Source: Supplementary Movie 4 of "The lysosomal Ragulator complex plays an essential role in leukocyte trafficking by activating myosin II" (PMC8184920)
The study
The authors ask whether Lamtor1, a lysosomal membrane protein of the Ragulator complex, has a part in the movement of leukocytes. They compare dendritic cells grown from mouse bone marrow (BMDCs) with and without Lamtor1, on flat surfaces and in three-dimensional gels.

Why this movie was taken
It is the wild-type (control) half of a pair; the companion movie shows Lamtor1-deficient cells. LPS-treated BMDCs were embedded in type I collagen gel (2 mg/ml), meant to mimic tissue, on one side of a Zigmond chamber; the chemokine CCL19 (5 μg/ml) was put in the other side, and filming began after about 20 min of incubation. Single grey-scale panel, apparently transmitted light, with no fluorescent marker described. One frame per minute according to the description; 31 frames, no printed clock or scale bar. The paper does not say which side of the image faces the CCL19, or what the rough bands along the top and bottom edges are.

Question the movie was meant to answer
How do wild-type dendritic cells behave in a 3D collagen gel with CCL19, in shape, in movement of their front and rear, and in speed?

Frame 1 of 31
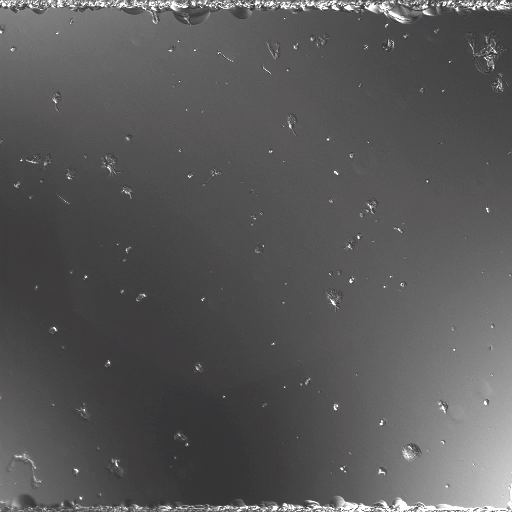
Mature dendritic cells sit scattered through a collagen gel, and several are already polarized, as expected about 20 minutes after CCL19 was added. LPS makes dendritic cells raise CCR7, the receptor for CCL19, which in the body guides them through tissue and lymphatics to lymph nodes. In other 3D studies such cells move in an amoeboid way, with little need for integrin adhesion: actin polymerization pushes the front between collagen fibres, while myosin II contraction squeezes the rear and brings the nucleus through. The movie tests how well wild-type cells couple front and rear, as the baseline for judging loss of Lamtor1.

Several cells have a broad, ruffled or branching body tapering to a single thin tail, probably a leading edge and a uropod. In a number of these the tail points away from the upper edge of the gel, hinting at a shared direction, though one frame cannot show travel or locate the CCL19. Other cells carry branched protrusions without an obvious axis, and some stay compact and round, perhaps unpolarized, poorly responsive or dying. The smallest specks are probably debris. The population therefore starts mixed; speed and rear retraction remain to be seen.

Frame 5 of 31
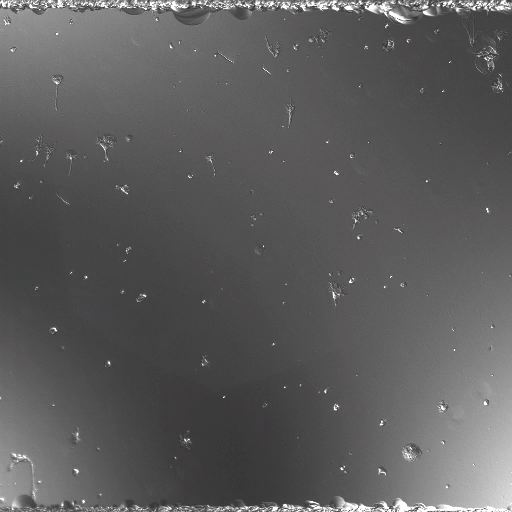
The polarized dendritic cells are now migrating, and most of those in the upper part of the gel head for the upper edge, so the shared axis suggested earlier does match their travel. Their bodies advance by roughly one to two body widths in about four minutes. That makes CCL19 on the upper side plausible, but two cells near the lower edge move the opposite way, one leaving into that border, so a gradient-wide response is not shown.

Front and rear are not equally matched in every cell. A cell at the upper left spreads its front and moves on while its tail tip stays almost in place, drawing out a long thread; its rear is probably held in the collagen until myosin II contraction frees it. Other cells pull the tail up behind them. A previously tailless cell has formed a front and tail. Another draws in its oblique tail within about two minutes, then grows a new one at a different angle, so polarity is rebuilt rather than merely turned. Right of centre, two branched cells meet and press together, one coming from below and the other shifting slightly down. Compact round cells stay put.

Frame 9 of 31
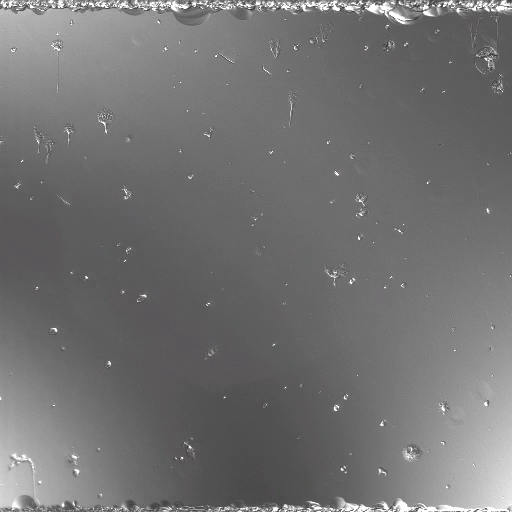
The upper dendritic cells keep travelling toward the upper edge, and rear release now shows as a separate, sudden step. The long-threaded cell at the upper left advances several body widths while its tail tip holds until frame 8, then the tip jumps forward by more than a body width in the final minute. The thread is longest just before that release, so the rear behaves as an anchor that gives way, not as a steadily slipping one. A cell at the left margin has passed into the upper border.

Elsewhere the rear catches up just as abruptly. The broad cell behind it keeps a long tail, then shortens it within about a minute. The large branched cell near mid-gel does likewise: its front moves up while the tail tip stays put, and in the final minute the tail pulls in under a widened, forked front. Such rapid release probably reflects myosin II contraction at the rear, although freeing from collagen fibres could contribute.

The two cells pressed together right of centre separate again, one leading upward, so contact need not mean fusion. Near the lower edge one branched cell heads for the lower border about as fast as the upper cells rise and another drifts down slowly, while a third, slightly higher, moves up. Lower cells still lack a common direction. Compact cells mostly remain still.

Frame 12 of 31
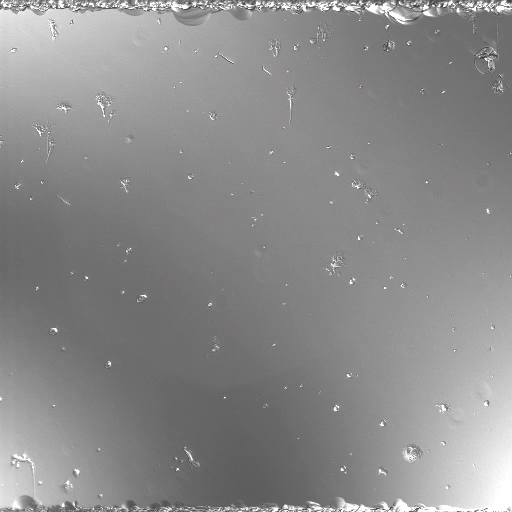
The long-threaded cell at the upper left now completes its rear recovery: its tail tip travels at roughly twice the body's pace or more over the first two minutes, so the thread becomes a short stalk as the body nears the upper border. Hold, release and recoil are thus successive phases in one cell. Myosin II contraction, stored elastic tension and release from collagen could each contribute.

Behind it, another cell travels upward and draws its tail into a wide, nearly tailless fan. The large broad cell beside it pulls in its main stalk between frames 11 and 12, but a small part at its side stays behind as a separate knob with a short thread, so some of its rear was probably stranded in the collagen. Others are still in the stretching phase: two long-tailed cells advance their bodies little while their tail tips hold. Tail length is therefore a passing state of the migration cycle.

Near the lower edge, one branched cell slips past a compact neighbour at about the speed of the upper cells, and another becomes elongated, broad front down and tail up. These cells are truly polarized, only in the opposite direction, so local cues or random migration remain possible.

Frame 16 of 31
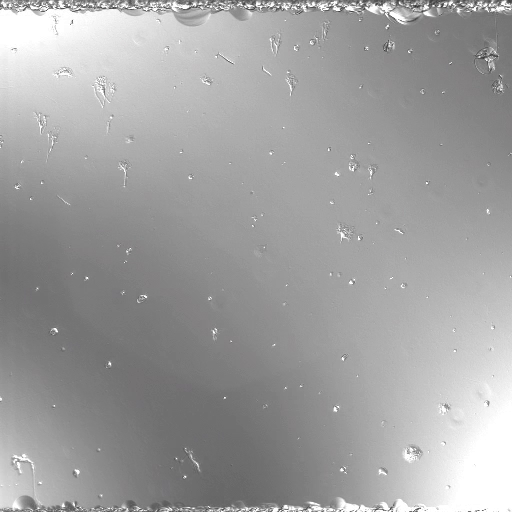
The fastest dendritic cells now travel with almost no tail, so a drawn-out rear is not needed for rapid migration in this gel. The cell that had retracted into a tailless fan glides upward about two body widths in four minutes as a wide crescent. The branched mid-gel cell covers a similar distance, keeping its rear close. Probably their contraction keeps pace with actin-driven protrusion at the front.

Two other cells show opposite phases of the stretch-and-retract cycle. One compact branched cell pushes its front upward while its rear lags, drawing out a stalk. The long-tailed upper cell holds its tail for about a minute, then shortens it over the next few as its front broadens.

Two moving cells in the upper half are now compact as well, one of them climbing as fast as the crescent. Both were branched or tailed earlier, so this is a contracted migrating form, distinct from the small round cells, which still stay put. The small branched cell in the lower gel also gains ground upward. One lower cell slips into the bottom border, while its elongated neighbour gains little ground; upward bias strengthens but is not universal.

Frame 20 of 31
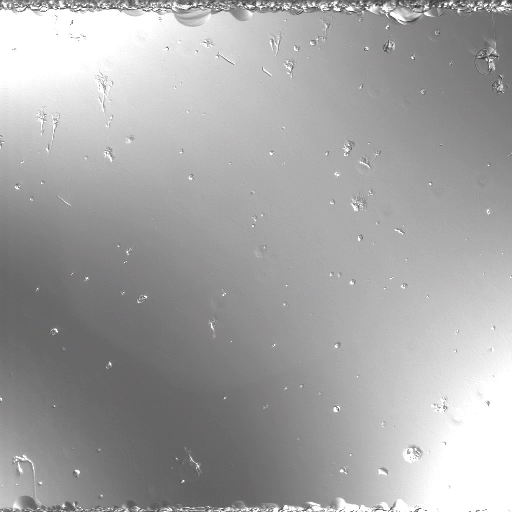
The dendritic cells can steer without losing front-rear coupling. In the upper left, one cell pushes its front obliquely, up and to the side, while its tail tip holds for about two minutes. Over the next two the rear pulls in, leaving a compact cell on the new line. The front thus sets direction first and the rear follows, probably through myosin II contraction once collagen lets go.

The tailless crescent, the compact upper cells and the branched mid-gel cell keep climbing, so low-tail migration is sustained. Other cells lag: two near the upper edge barely advance, and the large paired-looking cell on the left gains little. A thread now runs from its tail to the knob it left behind, so the stranded rear probably still tethers it.

Right of centre, another cell loses part of its rear: the swollen tip of its tail stays in the gel while the body moves on and the thread between them disappears. Release can therefore tear a rear as well as free it.

Lower in the gel, the small branched cell, which had rounded up, spreads a front upward again and draws out a new tail, with little gain so far. The elongated cell near the lower border has nearly stalled. The upward bias is consistent with CCL19 above but not proof of it.

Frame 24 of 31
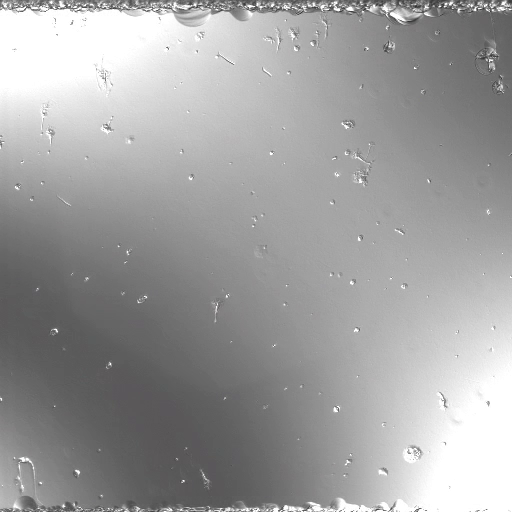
The stretch-and-retract cycle now runs the same way in dendritic cells heading in opposite directions. The small branched cell in the lower gel advances its front while its tail tip holds for about three minutes, then begins to pull the tail in within the last minute. The elongated cell near the lower border, called nearly stalled earlier, keeps its tail fixed as its front gains ground downward, then releases abruptly, leaving a faint trail and a bead where its tail tip had been held. This favours a cell-intrinsic cycle, probably rear tension building until myosin II contraction overcomes the hold of the collagen, with direction set separately.

Fronts can fail too. On the far left, the right-hand of two long-tailed neighbours draws its body back toward its tail in a single minute while the other stretches upward. Right of centre, the cell that had shed its tail tip slows and splits into two or three thin arms with swollen ends, perhaps competing fronts. The branched mid-gel cell passes over the shed tip, which is then no longer there, so it was probably picked up or dragged along; by the end it touches the many-armed cell.

Other upper cells, including the compact ones, still climb, and the crescent is close to the upper border, where overexposure hides its shape. Speed is therefore intermittent even in wild-type cells.

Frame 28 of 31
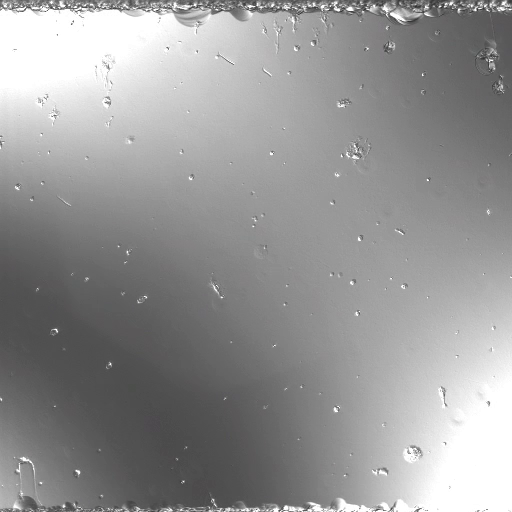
The dendritic cells now show how protrusion resumes after the rear lets go. On the far left, the cell whose body had drawn back re-extends within a minute, so its front had paused rather than failed. Both neighbours hold long tails until about frame 26, then shorten them within the next minute; one ends with a forked front. The small branched cell in the lower gel finishes retracting, rounds up, then elongates upward on a tilted axis.

Release may be costly: each of the far-left neighbours leaves a small bead where its tail tip had been held, and the beads stay put as the cells move on. They are probably torn-off bits of rear, as at the lower elongated cell. To their right, a climbing cell passes over the knob stranded earlier by the large paired-looking cell and goes on upward, leaving that knob in place.

The many-armed cell and the branched mid-gel cell become one broad, slowly rising mass; contact or overlap in depth is likelier than fusion, since another pair touched and parted early on. A compact cell behind the left half of the upper edge reaches the upper border, while the one right of centre keeps climbing. The elongated lower cell reaches the bottom border, so the upward bias remains incomplete.

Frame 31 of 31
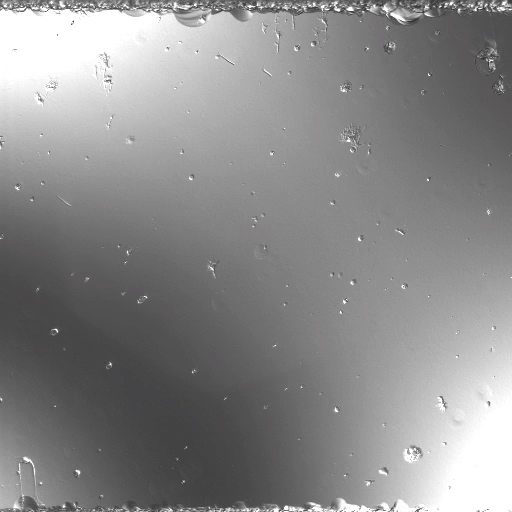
The dendritic cells end the film still cycling between stretch and contraction, and their relative speeds keep changing. On the far left, the cell that had paused now overtakes its neighbour, climbing about two body widths in three minutes while the neighbour barely advances. The tilted cell near mid-gel widens its front into a fork and draws in its tail as it climbs.

Contraction does not always yield advance: the cell at the lower right stretches thin, mostly by extending its lower end, then collapses within a minute into a compact, branched shape slightly lower than before. Its upper front probably lost dominance.

In the upper left, the cell that passed over the stranded knob climbs on and meets the large paired-looking cell that had left it, whose tail still trails below. The knob and the beads on the far left do not move, so they are probably shed rather than still pulled along. The merged mass rises as a broad fan with smaller bodies behind it, consistent with overlapping cells. The compact cell right of centre still climbs, several upper cells are at or in the upper border, and the lower elongated cell has disappeared into the opposite one. Wild-type movement is thus fast but intermittent, biased upward without proving chemotaxis.

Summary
LPS-matured dendritic cells migrate through collagen by pushing out a front, stretching, then recovering the rear. In other work, mature dendritic cells concentrate myosin II at the rear (PMC8487646) and cross collagen largely without integrins (PMC4583262); neither was imaged here. At 0 min (frame 1) the population was mixed, with polarized, branched and compact cells. By 4–8 min most polarized upper cells were moving toward the upper edge, one with a thread-like tail several body widths long. Its tail tip held until 7 min (frame 8), then released and caught up by 11 min, so long tails are a passing phase. At 15 min (frame 16) some cells travelled fast with almost no tail, while others were still stretching. Between 19 and 30 min cells steered, paused, forked and re-extended, and several left bits of rear in the gel. By the end several upper cells had reached the upper border, and three lower cells had gone out through the lower one.

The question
Partly answered. Wild-type cells have a broad, often branched front and a tapering rear. The front usually advances first while the tail tip holds, then the tail retracts, often within a minute (frames 5–12, 24–28). Some cells instead move compactly, with front and rear closely coupled (frames 16, 24, 31). Fast cells cover roughly 0.4 to 0.8 of a body width per minute, intermittently; without a scale bar I cannot give absolute speed. About twelve cells travel toward the upper edge and three toward the lower one, all three starting in the lowest part of the gel. CCL19 above is plausible, but the source side is unknown, so chemotaxis is not proven. In the Lamtor1-deficient companion movie many cells also stretch toward the same edge, but several keep long, fixed tails for much of the film and gain little ground. That points to rear recovery as the step that differs, by eye only.

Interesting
1. Rears tear. The large paired-looking cell strands a knob by frame 12 and seems tethered to it by a thread at frames 18–20. A cell right of centre sheds its tail tip by frame 18, and the lower elongated cell and both far-left cells leave beads (frames 24–27). Membrane bodies called migrasomes form on retraction fibres, but over hours (PMC11473597); these pieces appear within minutes of stretching, so tearing fits better. Moderate confidence in shedding, low in mechanism. Test: membrane label with myosin II inhibition, counting pieces per retraction.

2. A later cell veers sideways to the knob lying on an earlier cell's route, then climbs to meet that cell (frames 16–31), and the mid-gel cell passes over a shed tip that then vanishes (frames 20–24). Dendritic cells may follow collagen channels or take up deposited material. Low confidence, two cases. Test: image collagen by reflection, label membranes, and compare followers with track-free controls.

3. Upward cells gain speed: all five followed from frame 1 through frames 16–20 moved faster in frames 16–20 than in frames 1–5 or 1–9, and the small branched lower cell climbs over twice as far in frames 24–31 as in frames 1–9. A steepening gradient, greater CCL19 concentration or delayed polarization could explain this. Moderate confidence in the speed change, low in cause. Test: track many cells with a fluorescent gradient tracer and uniform CCL19.

4. Downward cells use the same stretch-and-release cycle as upward ones (frames 16–24), suggesting that the cycle is separable from direction. Moderate confidence. Test: live myosin II and actin reporters, with CCR7 blockade and low-dose myosin inhibition, measuring retraction and direction separately.

